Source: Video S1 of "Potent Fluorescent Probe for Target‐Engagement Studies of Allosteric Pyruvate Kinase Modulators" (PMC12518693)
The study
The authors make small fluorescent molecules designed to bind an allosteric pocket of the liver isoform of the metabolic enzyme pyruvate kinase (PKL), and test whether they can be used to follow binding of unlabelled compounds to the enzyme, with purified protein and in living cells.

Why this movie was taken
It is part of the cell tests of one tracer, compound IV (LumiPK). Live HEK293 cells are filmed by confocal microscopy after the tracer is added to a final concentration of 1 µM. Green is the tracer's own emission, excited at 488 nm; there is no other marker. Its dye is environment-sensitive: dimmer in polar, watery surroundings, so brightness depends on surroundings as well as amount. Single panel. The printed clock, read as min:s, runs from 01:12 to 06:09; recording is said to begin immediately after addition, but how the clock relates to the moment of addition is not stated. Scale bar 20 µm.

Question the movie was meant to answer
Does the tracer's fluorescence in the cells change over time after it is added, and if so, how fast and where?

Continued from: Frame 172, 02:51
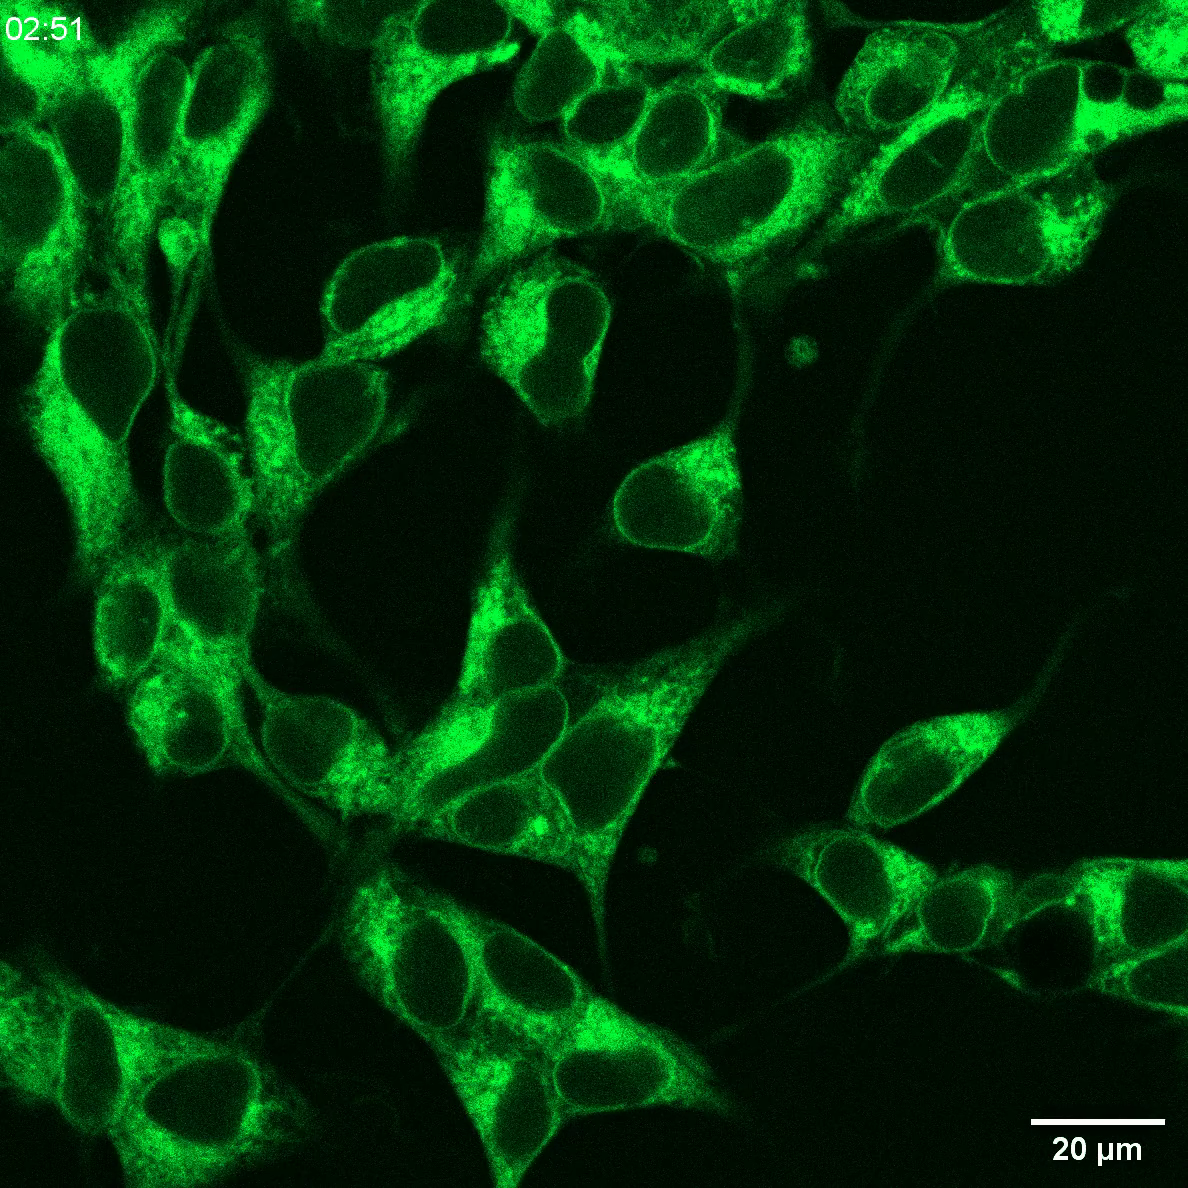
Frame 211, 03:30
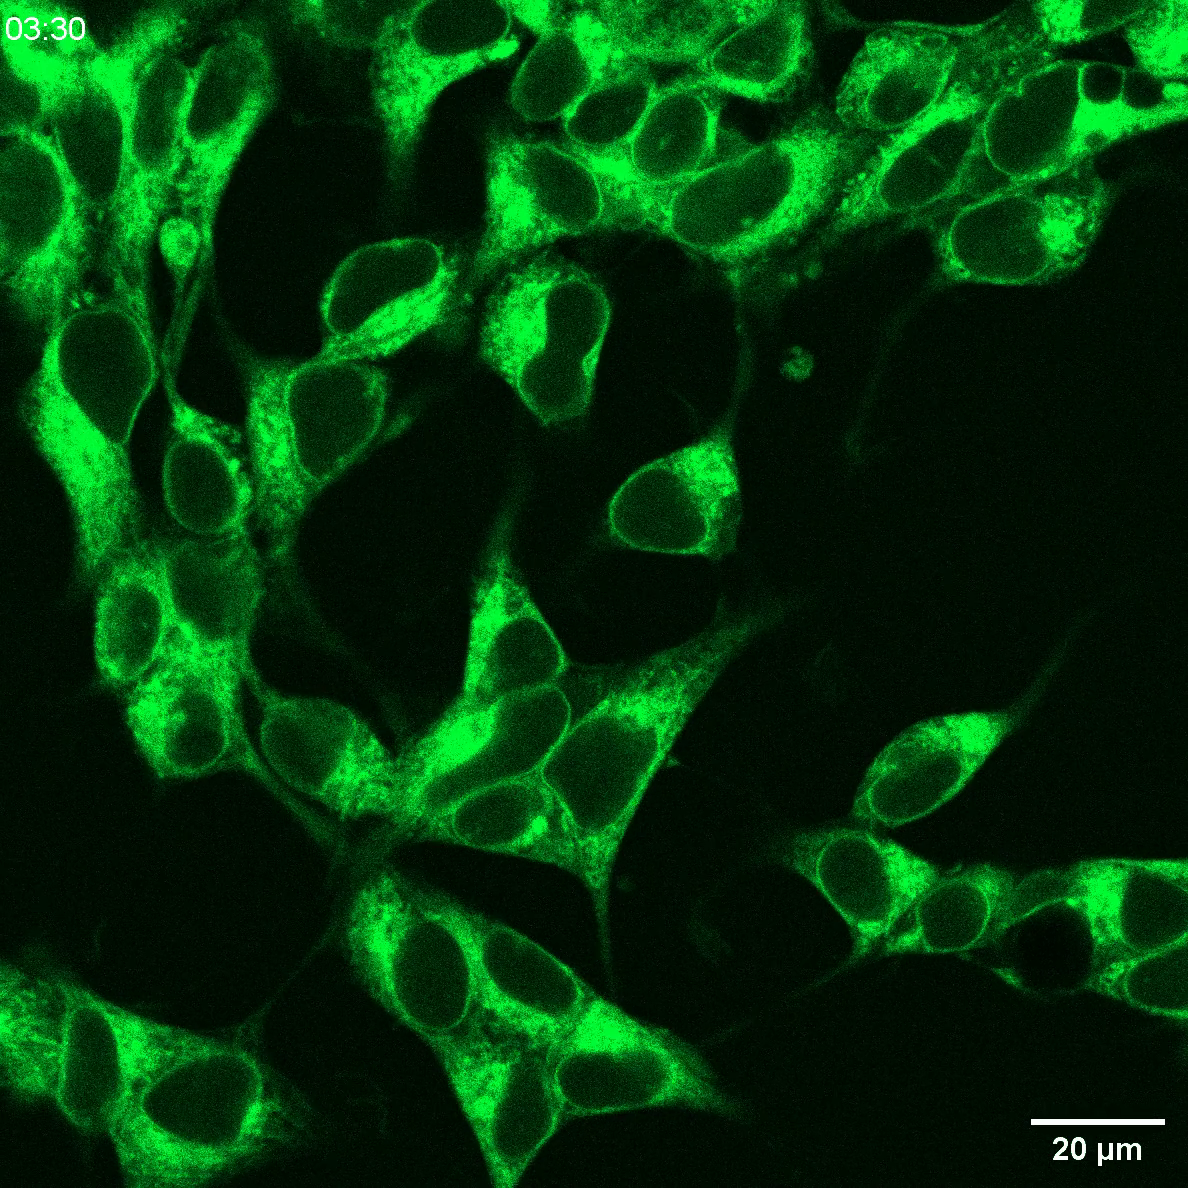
LumiPK loading is slowing: over 39 seconds, nearly twice the previous interval, cytoplasmic emission gains only modestly. The display limit cannot fully explain this, because dimmer cytoplasm well below it also rises little. The cells are therefore probably nearing a balance between tracer entering and leaving, with intracellular sites filling toward equilibrium. Photobleaching under repeated scanning could also offset part of continuing uptake.

The distribution holds, with grainy perinuclear cytoplasm and nuclear rims labelled, nuclei much dimmer and the upper-cluster inclusions still dark. Given this extra time, the nucleoplasm still does not catch up, so its dimness is unlikely to reflect slow entry and more likely reflects few retaining or brightening sites.

Small bright bodies beside one nucleus in the left-hand chain become clearer, probably organelles gathering tracer or moving into the focal plane; the compact body in the central group is at the display limit and cannot be followed. The isolated cell with the long thin process puts out, from about 03:06, a second fine branch some 7 µm long, probably a filopodium extending or swinging into the focal plane. Labelled cells thus keep remodelling their edges, and none bleb. PKL binding remains untested here.

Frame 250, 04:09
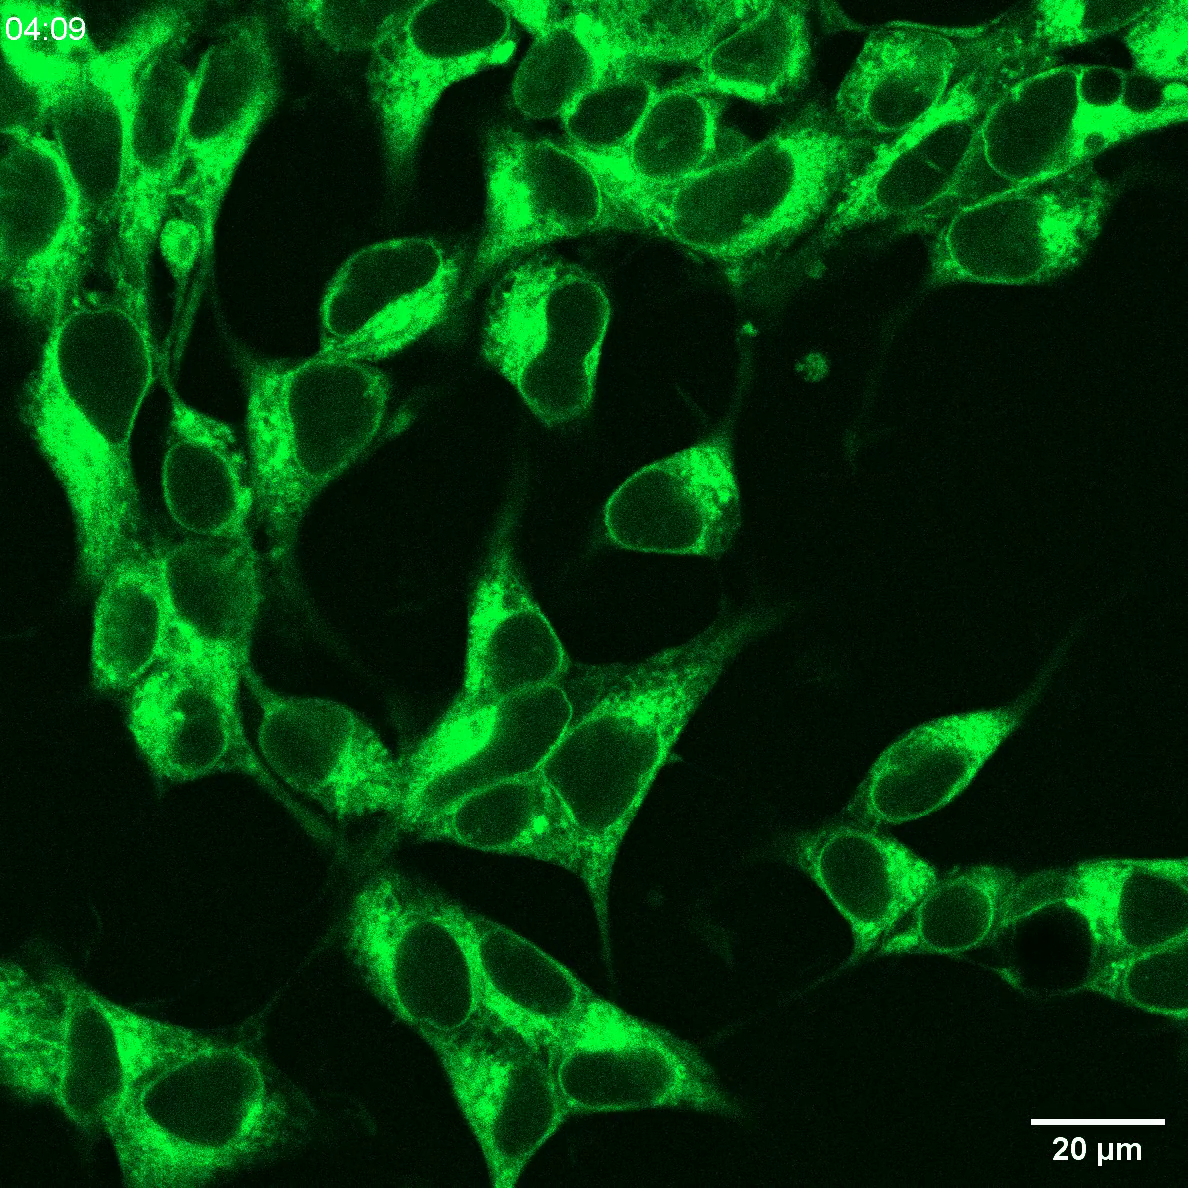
LumiPK has reached a near-steady level in the cells: over these 39 seconds cytoplasmic emission gains only about 3%, and barely changes even in moderately labelled cytoplasm where a further rise would still register. Tracer entry and exit are therefore probably close to balance. A small continuing gain offset by photobleaching would look the same, and the brightest perinuclear regions are too near the display limit to judge.

The cells keep the same distribution at this plateau, with grainy cytoplasm and nuclear rims labelled and nuclei and upper-cluster inclusions dim, so tracer is not slowly passing on to another compartment. The small bodies beside the nucleus in the left-hand chain are less distinct again, which makes movement through the focal plane likelier than steady tracer gathering. A two-lobed glowing particle, one of those already drifting between the cells at 02:12, tumbles out from beside the upper cluster and reaches the isolated cell's thin process, but no uptake is seen. A steady level shows equilibrium, not PKL occupancy, since membrane partitioning would also level off.

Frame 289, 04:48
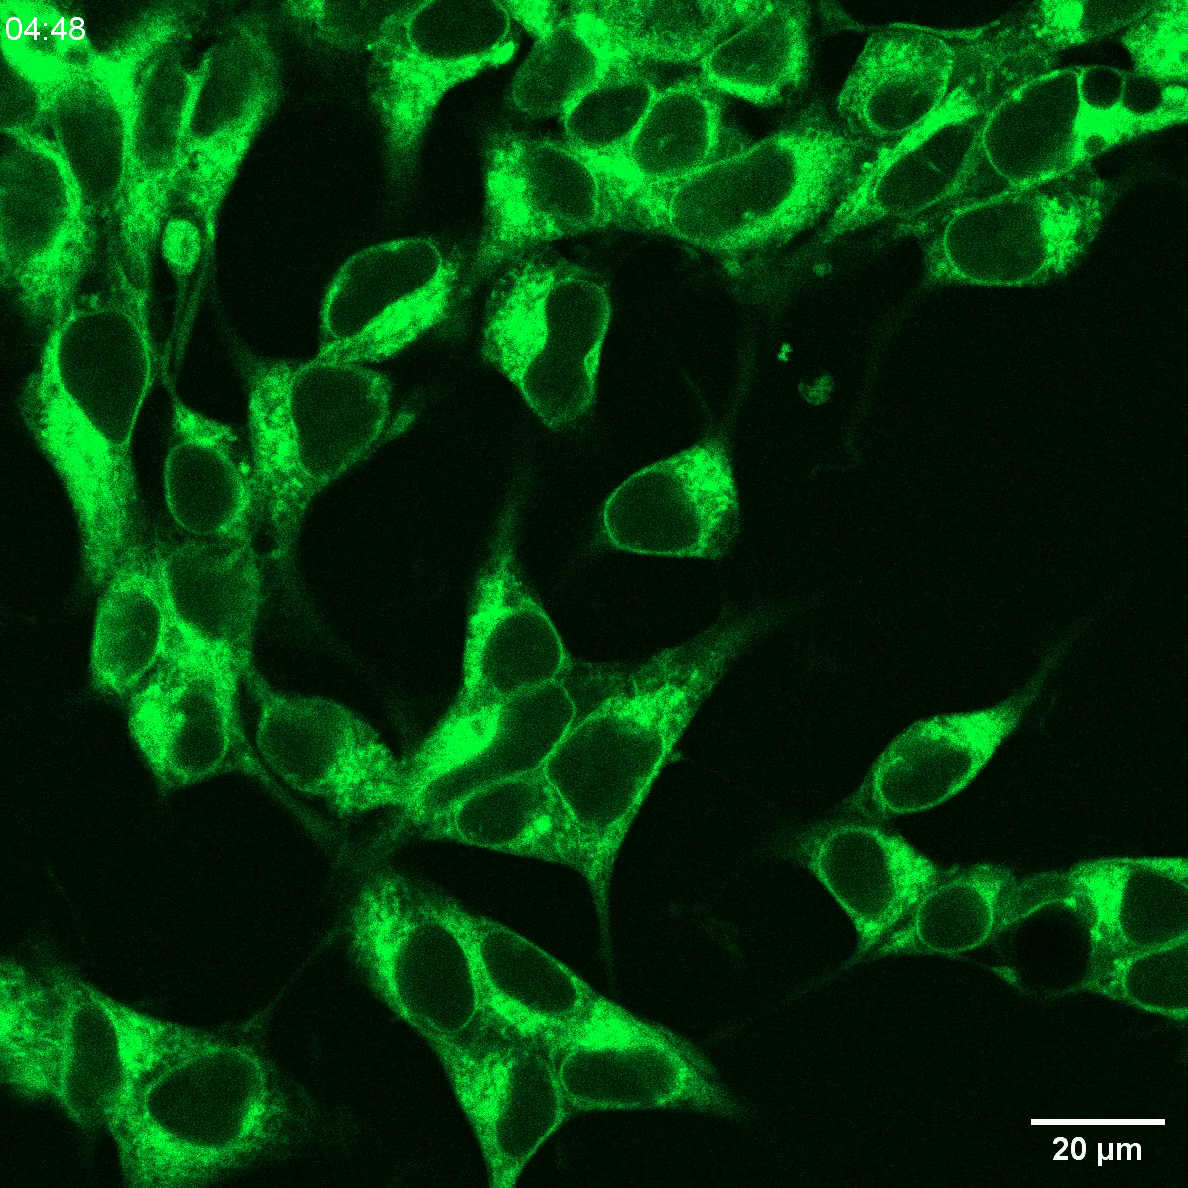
LumiPK holds its near-steady level: over another 39 seconds cytoplasmic emission slips by only about 2% in the typical region. The loss is uneven, near 5% in some cells and absent in others, so it looks less like uniform bleaching than like small shifts in focus or cell position, though some bleaching may contribute. Balanced entry and exit stays the simplest reading, since no region shows substantial continued loading.

The cells keep tracer in grainy perinuclear cytoplasm and nuclear rims, while nucleoplasm and the upper-cluster inclusions stay dim. The grains shift slightly without changing overall labelling, as expected if tracer stays associated with moving organelles. A small spot just inside the lower edge of one large nucleus in the upper group, there since the early filling, remains in place as the nucleus drifts. Such persistence suggests an envelope infolding or a pocket of cytoplasm rather than tracer filling the nucleus; cultured cells are known to form such infoldings, the nucleoplasmic reticulum (PMC5547041).

The small glowing particle leaves the thin cell process, returns to it once and ends nearer the larger particle, so it was not captured. Cells remain spread without blebbing; PKL occupancy is still untested.

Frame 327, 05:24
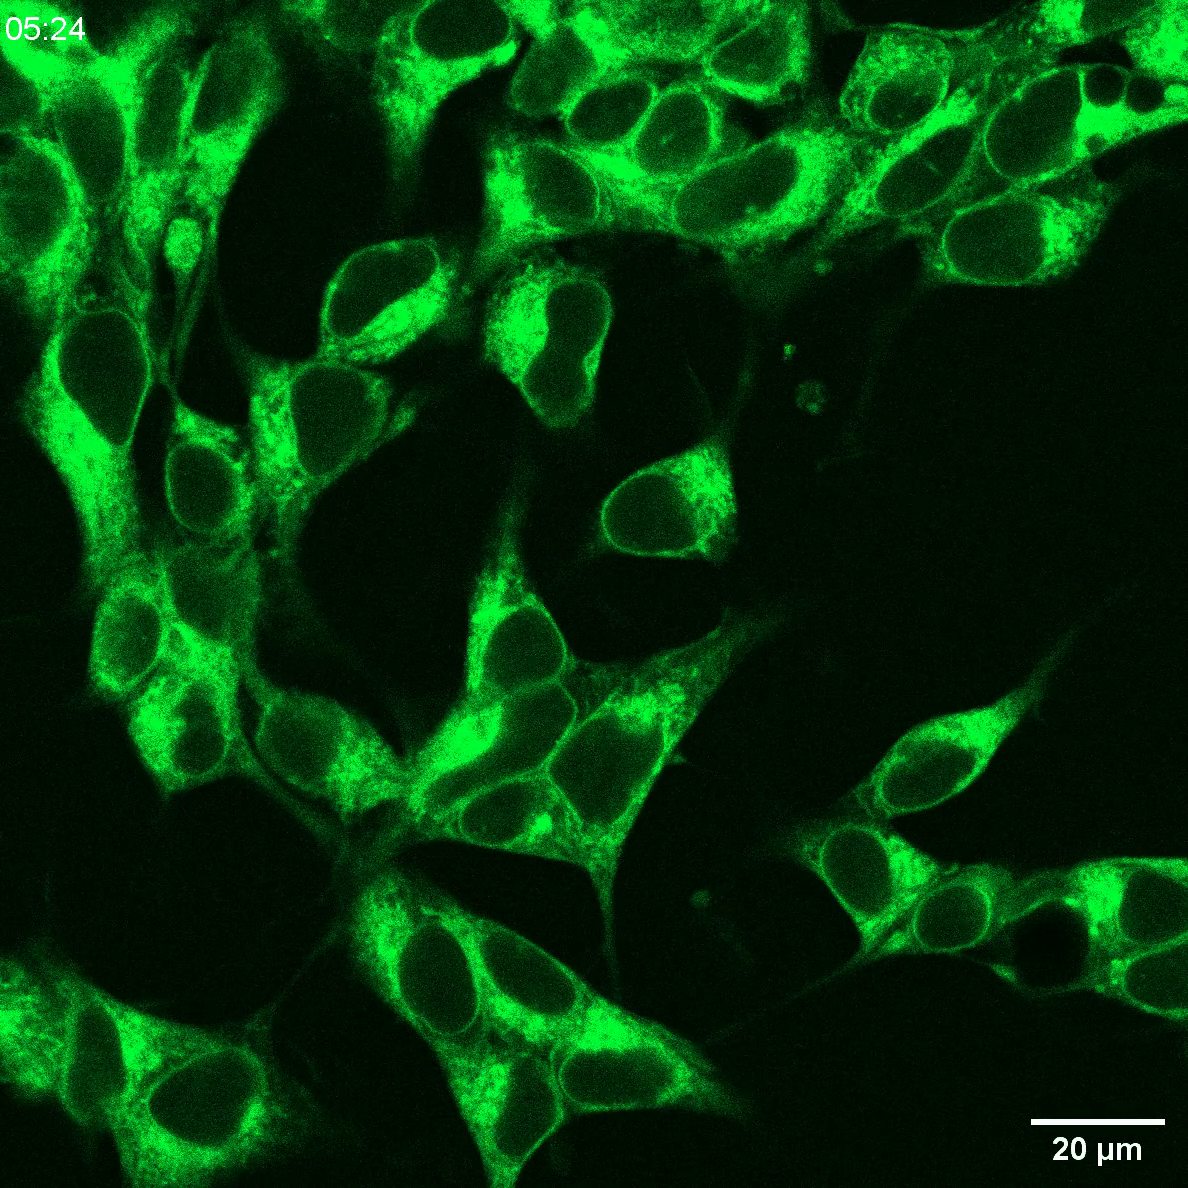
LumiPK stays near its steady level in the cells for another 36 seconds: the typical region loses about 1% more, making roughly 3% since 04:09. A few cells have lost close to 10% while others hold or gain slightly, which suits small changes of focus and position together with, at most, slow bleaching replaced by fresh tracer from the medium. Balanced entry and exit therefore remains the simplest reading. The distribution also holds, with grainy perinuclear cytoplasm and nuclear rims labelled, and nuclei and upper-cluster inclusions dim.

The cytoplasmic grains shift slightly while overall labelling holds, which suits tracer held on mobile organelles. The bright wedge of cytoplasm in the indentation of the bean-shaped nucleus keeps its brightness, and the spot in the large upper nucleus persists. Both are therefore probably lasting folds of the nuclear border filled with cytoplasm or membrane, rather than tracer moving into or out of the nucleoplasm. The isolated cell's fine branch is still extended beside its thicker process. The cells show no blebbing, and PKL occupancy is still untested.

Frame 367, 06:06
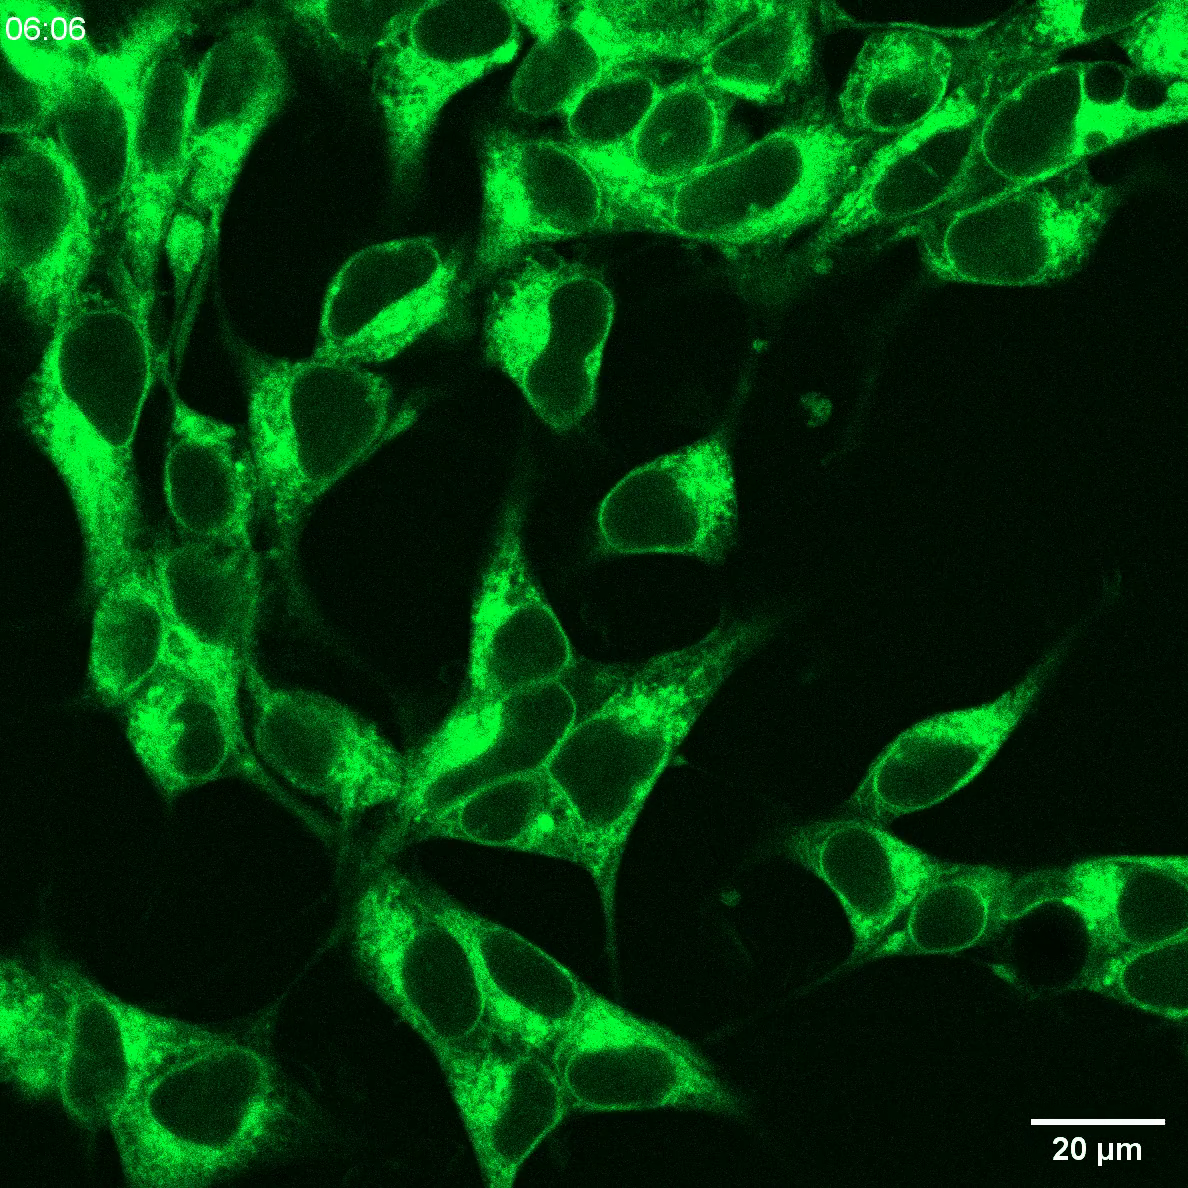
LumiPK stays at its near-steady level in the HEK293 cells, with no sustained rise or fall in moderately labelled cytoplasm over these 42 seconds. The plateau has now lasted about two minutes, after a rise that was steepest near 01:50 and had slowed by 03:30. That suits a small molecule equilibrating across the plasma membrane, with entry and exit balanced, though slow uptake offsetting bleaching is not strictly excluded.

The tracer keeps its pattern of grainy perinuclear cytoplasm and nuclear rims, with nuclei and upper-cluster inclusions dim, so no later redistribution appears. The spot in the large upper nucleus is still there, now broadly joined to the cytoplasm below it. That favours a stable infolding or a knob of cytoplasm pressed into the nucleus over something briefly crossing the focal plane. The small glowing particle wanders back and forth and ends near the thin cell process, as expected of free diffusion; contact or uptake is not shown.

The isolated cell's fine branch fades from about 05:36, leaving a faint thin sheet in its place, so the cell edge is still active, and the cells remain spread without blebbing. Fast, stable cytoplasmic labelling is therefore clear, but how much of it is PKL-bound would need competition by an unlabelled ligand or loss of the enzyme.

